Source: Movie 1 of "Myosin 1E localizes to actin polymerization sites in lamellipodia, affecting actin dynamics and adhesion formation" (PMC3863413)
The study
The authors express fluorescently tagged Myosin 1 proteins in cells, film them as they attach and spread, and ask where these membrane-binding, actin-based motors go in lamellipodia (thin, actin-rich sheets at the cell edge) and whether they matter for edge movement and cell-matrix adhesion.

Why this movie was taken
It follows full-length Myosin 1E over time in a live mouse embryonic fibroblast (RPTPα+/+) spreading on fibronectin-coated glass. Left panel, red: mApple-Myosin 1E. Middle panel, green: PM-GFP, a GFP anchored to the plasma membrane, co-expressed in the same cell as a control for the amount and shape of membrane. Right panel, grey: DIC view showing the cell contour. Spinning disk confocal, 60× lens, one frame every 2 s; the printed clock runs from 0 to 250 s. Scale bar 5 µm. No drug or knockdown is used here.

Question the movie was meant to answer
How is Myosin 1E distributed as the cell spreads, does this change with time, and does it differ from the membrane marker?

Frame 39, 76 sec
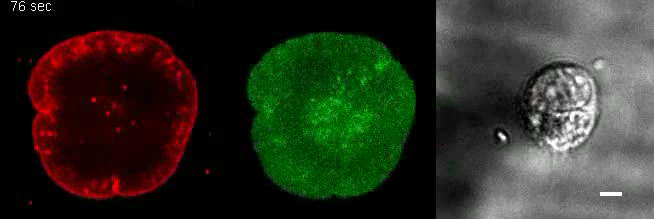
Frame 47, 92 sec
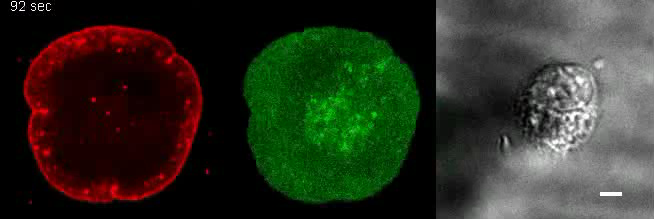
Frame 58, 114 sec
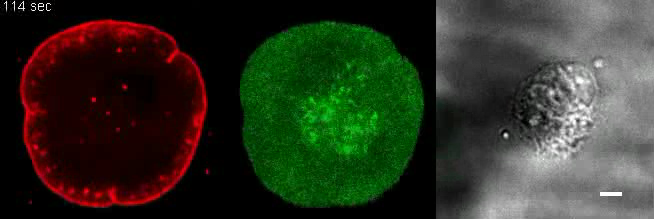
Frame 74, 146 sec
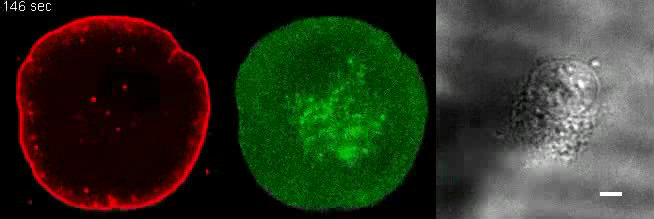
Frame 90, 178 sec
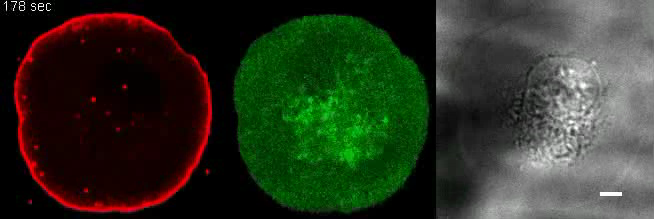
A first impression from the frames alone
Myosin 1E accumulates at the rim while the edge slows and stays after it stalls. Seen: the Myosin 1E rim brightens mainly between about 76 and 146 s, while edge speed falls from about 4-5 to 2 µm/min. It remains on the almost static edge to 250 s with only a modest decline. PM-GFP shows no rim at any time. Known: type I myosins bind acidic lipids and actin, some respond to load, and slowing spreading usually comes with rising membrane tension or retrograde flow. Inference: Myosin 1E may report load or continuing actin turnover at the membrane-actin interface rather than protrusion speed. It might also hold membrane to actin as tension rises. Simple geometry, with the same pool packed against a steadier edge, is the main alternative.

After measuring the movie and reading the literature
Myosin 1E edge rim brightens as spreading slows
In one spreading fibroblast, Myosin 1E gathers from a broad band into a bright thin rim as the edge slows, and the rim fades only slowly after the edge stops; the authors already plotted this, and it need not mean that the motor senses force.

The cause of the rim cannot be settled here: rim turnover, actin and tension were not imaged, and the simplest model I tried failed. What is seen is one fibroblast whose Myosin 1E changes from a broad, spotty band to a thin bright rim as spreading ends.

Edge speed falls from 5.7 µm/min at 20-30 s to 0.6 at 160 s. The mean rim rises from 109 at 80 s to 160, then declines to 129 at 250 s on a static edge. Between 80 and 160 s the rim rises more than 10% in 24 of 24 sectors; the membrane marker does so in 0 of 24. At 250 s, 20 of 24 sectors keep at least 70% of their 160 s rim. There are no repeated frames and practically no saturation. Bleaching may share in the late decline.

Most of the late rise looks like redistribution. The rim share of the outer 5 µm grows in 24 of 24 sectors, the signal 1-5 µm behind falls in 23 of 24, and net raw gain is under half the rim gain in 21 of 24. The result depends on background: with local background removed the last count is 18 of 24, and 12 or 9 of 24 for windows ending at 140 s. Net recruitment during slowing is therefore possible. A constant-deposition, single-decay model fitted poorly and wrongly predicted growth after the stall. Intensities cannot show whether the same molecules move outward.

Rim and local speed do not track: sector timing is unrelated and the residual correlation lies within a rotation null. Within single frames faster sectors even tended to be brighter. Slowing is nearly synchronous, so these tests are weak.

Rise while slowing appears in 2 of 4 TIRF movies opened. Persistence is shown in 0 of 4; Movie 6 loses its rim, from 96 at 96 s to 14 at 208 s, though lift-off from the glass could do this. Another full-length cell in Fig. 4Bi is much weaker at +100 s.

The source paper says accumulation peaked at the end of active spreading, uses PM-GFP against geometry and plots the rise in Fig. 1J. Its headless tail also forms a rim, which weakens motor load sensing unless it joins endogenous protein. Tension-linked recruitment of Myo1E is published at endocytic sites, and stress-linked Arp2/3 enrichment at fibroblast edges. The finding is real and already plotted; its load reading is untested.

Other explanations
1) Net recruitment to the tip by transport or new actin sites, the authors' view (about 30% as main cause). For: photoactivated Myosin 1E is tip-biased 2 s later; background-subtracted band load rises 297 to 364 from 60 to 140 s. Against: raw band load does not rise (502 to 483, same call); 336 to 337 background-subtracted from 80 to 160 s.
2) Rim reports load or membrane tension (about 10% as main cause). For: timing with slowing; Myo1E goes to more endocytic sites when tension rises (PMC12956820). Against: local rim and speed do not track; Movie 6 loses its rim after the stall; another full-length cell is much dimmer at +100 s (Fig. 4Bi); a headless tail makes the rim (Fig. 4Ci), though it may join endogenous protein. Tension was not measured.
3) Myosin 1E holds membrane to actin as tension rises: a functional claim, untestable here; about 3%. Macrophages lacking Myo1e/f have lower tether force (PMC6425032).
4) Artefact for the rise: about 2%. PM-GFP flat in 24 of 24 sectors (none up 10%), no saturation. Bleaching may still shape the late decline.

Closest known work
Nearest: PMC3863413 (source, opened): same cell, rise, control and peak time. Left as new: only the band budget and the slow decline without retraction, in 1 cell.
PMC12956820 (opened, passages): Myo1E recruited to more clathrin sites as membrane tension rises; same protein and load idea; endocytic sites in iPSCs, not the cell edge.
PMC13015326 (opened, passages; preprint): Arp2/3 enriched at the edge of spreading fibroblasts, linked to interface stress; another protein.
PMC6425032 (opened, passages): Myo1e/f at the phagocytic cup edge; knockout lowers tether force, edge speed unchanged.
PMC4969604 (abstract only): NM1 and membrane tension.
Gauthier 2011 (tension in spreading): recalled, not found or opened.

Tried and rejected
Membrane-geometry artefact; saturation or repeats; local rim-speed coupling (within null); single-residence-time model (poor fit); a constant outer-5 µm total as a strict rule (only 15 of 24 sectors within 15%); debris as bleaching control (one clean spot). A check edge tracking of Movies 3 and 5 was clipped at the text mask and is not used; Movies 5 and 6 were redone. In Movie 5 the detected edge lies slightly outside the bright red rim, so its 1-3 µm strip was read as the near-edge zone. Movie 6 rim correlates positively with speed over the whole movie (0.81), because the rim is lost after the stall; this goes against a rim that stays. Within-frame rim-speed correlation across sectors was positive (0.40-0.65 before about 180 s), against 'slower means brighter' locally; it may reflect fixed sector differences.

